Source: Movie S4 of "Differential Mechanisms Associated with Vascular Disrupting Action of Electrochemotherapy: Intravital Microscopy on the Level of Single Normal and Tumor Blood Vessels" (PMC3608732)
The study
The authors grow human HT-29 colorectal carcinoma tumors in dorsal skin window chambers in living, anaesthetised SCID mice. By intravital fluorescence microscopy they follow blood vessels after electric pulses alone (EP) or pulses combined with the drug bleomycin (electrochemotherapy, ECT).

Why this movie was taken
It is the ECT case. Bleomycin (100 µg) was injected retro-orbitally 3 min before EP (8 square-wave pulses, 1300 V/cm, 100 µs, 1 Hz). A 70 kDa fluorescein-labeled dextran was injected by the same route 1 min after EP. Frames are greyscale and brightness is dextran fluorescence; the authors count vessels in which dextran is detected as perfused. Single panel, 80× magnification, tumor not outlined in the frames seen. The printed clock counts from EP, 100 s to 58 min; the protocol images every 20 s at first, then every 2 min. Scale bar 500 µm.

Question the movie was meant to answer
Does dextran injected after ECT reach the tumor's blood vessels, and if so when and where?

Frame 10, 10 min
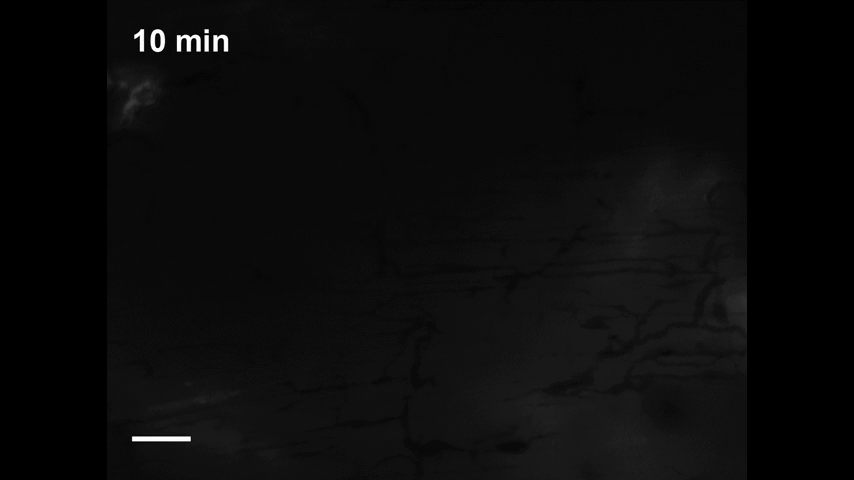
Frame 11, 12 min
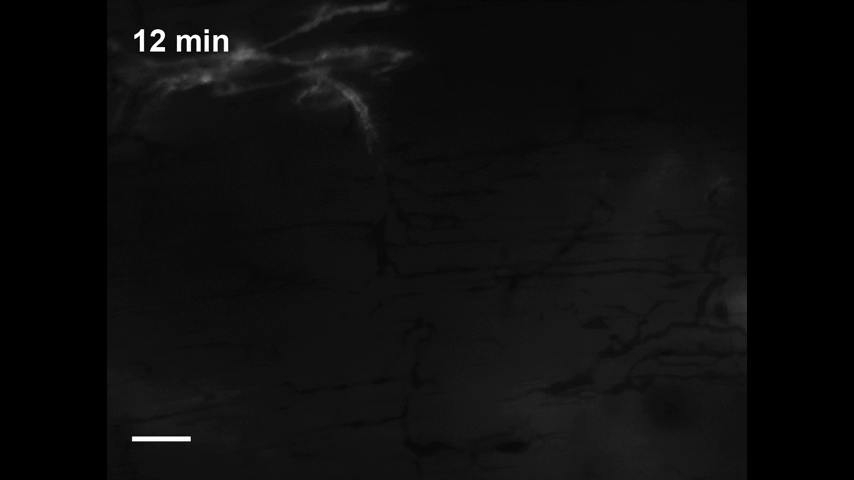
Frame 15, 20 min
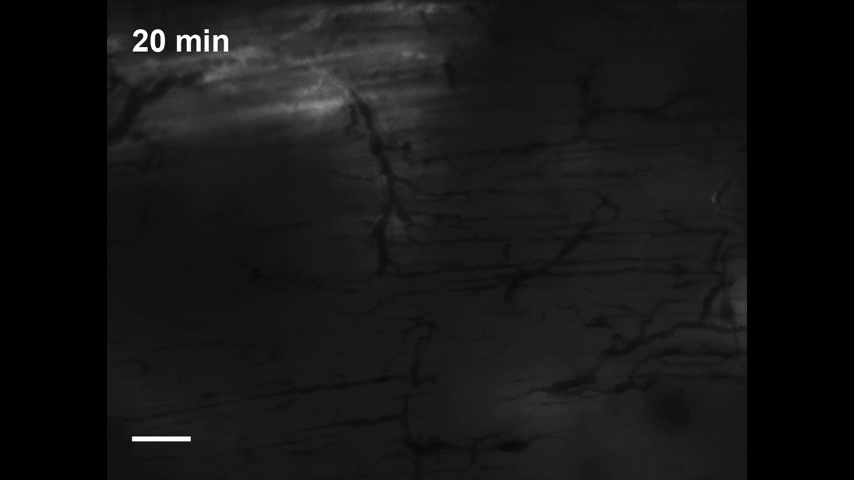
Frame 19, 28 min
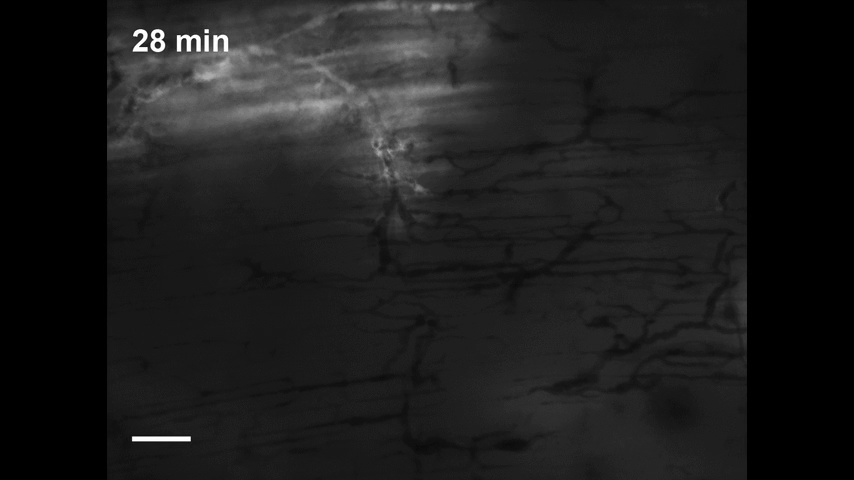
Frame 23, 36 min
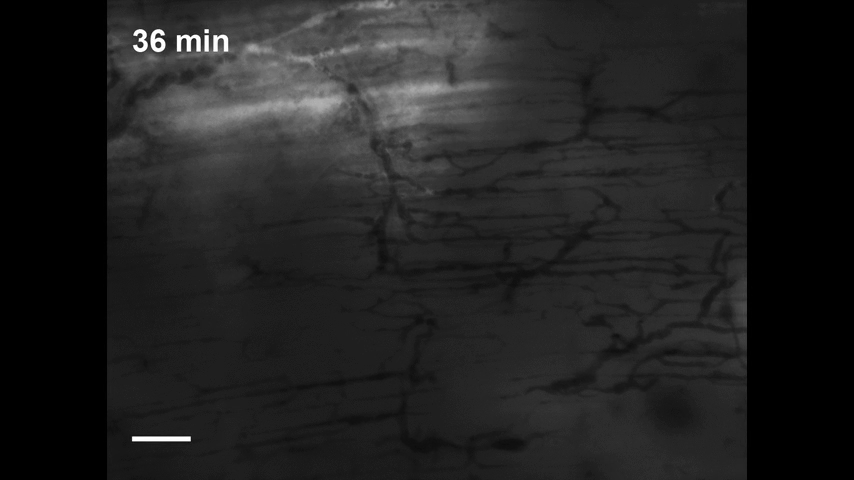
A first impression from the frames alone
Returning plasma threads through the dark column, then breaks into a branching bright pattern. Seen: at 22 min thin bright threads enter the dark column, at 24 min the fill has a ragged front, and at 26–30 min it becomes bright strands and clumps around dark gaps. Known: low-viscosity fluid pushed into a more viscous one can finger, and red cells aggregate at low shear. Inference: dextran-bearing plasma may penetrate a packed red-cell plug by fingering instead of pushing it forward. A vessel could then score as dextran-positive and perfused while its red cells, and so its oxygen supply, barely move.

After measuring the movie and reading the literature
Returning plasma streaks past stagnant blood, then darkens
After electrochemotherapy one large vessel briefly refilled with fluorescent plasma in streaks and clumps and then turned dark again within about ten minutes, probably by uneven mixing with stagnant blood, although red cells themselves were not imaged.

The test that would decide the mechanism, comparing red-cell and plasma movement, cannot be run: there is one dye and one frame every two minutes. What follows is one vessel in one mouse.

In this electrochemotherapy movie a vessel about 90 µm wide, dark from 16 to 22 min after an earlier brief filling, refills with dextran-bearing plasma. At 22 min only its top has brightened; by 24 min brightness has advanced about 1 mm with a ragged tip; at 26-30 min the lower stretch shows strands and clumps around dark gaps. They lie inside the outline of the former dark column, and 43 to 70 of 75 cross-sections carry a bright internal peak where none did before. The structure is real. But at most 10 of 75 cross-sections carry two or more strands, and at 24 min the typical bright band is about as wide as the vessel. 'Threads' describes the tip and a few places, not the whole fill.

Plasma fingering through a stationary red-cell plug is therefore not the best reading. Most of the width upstream became bright, and two side branches lit up, giving displaced blood an outlet (seen by eye, not measured). Almost nothing entered below the fork at 24 min; a slight later rise matches the background. The streaks rearranged until 30 min and then froze. I favour incomplete displacement and mixing in a sluggish vessel with a stalled lower end. That the dark material is packed red cells is inferred.

One edge line was present in the first filling and may be a separate vessel. Afterwards the lower half darkened from the far end backwards, 0.9 to 6.8 min, but the top darkened early too and the whole-vessel trend is not significant.

A similar appearance occurs in one vessel of the pulse-only movie S3, so it was not confined to the bleomycin movie. It is not seen in untreated S1, which starts already filled and so cannot control for a filling front; a texture index did not separate the movies.

The paper reports and plots the transient re-perfusion and its loss, not the lumen texture. Closest in print is plasma loss with trapped erythrocytes after a combretastatin derivative, and erythrocyte stacking after electric pulses. What is left is a live picture of uneven, short-lived refilling, and a modest caution: a dextran-positive vessel is not shown to carry red cells normally.

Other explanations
1. Plasma fingers through a stationary packed plug (about 0.15). For: ragged tip, dark gaps, almost no entry below the fork. Against: most of the width brightens upstream, at most 10 of 75 rows hold two or more strands, the pattern rearranges. Its decisive test, red-cell against plasma speed, cannot be run.
2. Separate small or paired vessels over the main one (about 0.1). For: one edge line just above the fork also shows in the first filling at 14 min (correlation 0.43 in that zone at frame 17; 0.36 in the upper zone). Against: lower stretch 0.02, -0.06, -0.28 at frames 17-19, and the pattern lies inside the dark outline.
3. Leaked dextran around the vessel (about 0.08). For: the tissue halo grows and blurs contrast. Against: sharp strands that vanish in minutes.
4. Platelets, white cells or clot forming the clumps (about 0.05): no marker, not testable.
5. Focus, display or compression artefact (about 0.02): drift under about 1 px, lumen not saturated.

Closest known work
Nearest, PMC2394288 (passages opened): intravital microscopy of rat tumours after a combretastatin derivative; arteriolar constriction, then 'the plasma volume in tumour vessels gradually decreased, and many erythrocytes remained'. Same: vessels left full of cells after upstream constriction. Differs: other agent; no dextran refilling front, no reperfusion of such vessels.
PMC3464392 (passages opened): pulses in mouse skin; vascular lock about 10 min with slowed dextran filling, erythrocyte stacking on histology at 1 h. Differs: normal skin; no streaking in the passages read.
PMC2361464 (passages opened): electrochemotherapy of sarcoma; vessels stacked with erythrocytes at 8 h. Differs: histology, no plasma front.
PMC10647121, PMC12340613 (search results only): stalled red cells or flow in brain capillaries.
Two searches for plasma fingering or channels through packed red cells found no matching vessel study.
Left as new: only the live picture of uneven, short-lived plasma refilling of a dark vessel after pulses, in one ECT and one EP vessel.

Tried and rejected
Texture index across S1, S3, S4: mostly 0.06-0.10 in all three, no separation; not used. Fixed small vessels, tested by correlation with the first filling: rejected for the lower stretch, not for one edge line. Whole-vessel wave of re-darkening: not significant when binned (p 0.13, 0.08); the per-pixel p-values are not independent and are not used. Clear dextran entry below the fork: not seen at 24 min; a small later rise is not separable from background. Many parallel fingers: not supported, at most 10 of 75 rows.

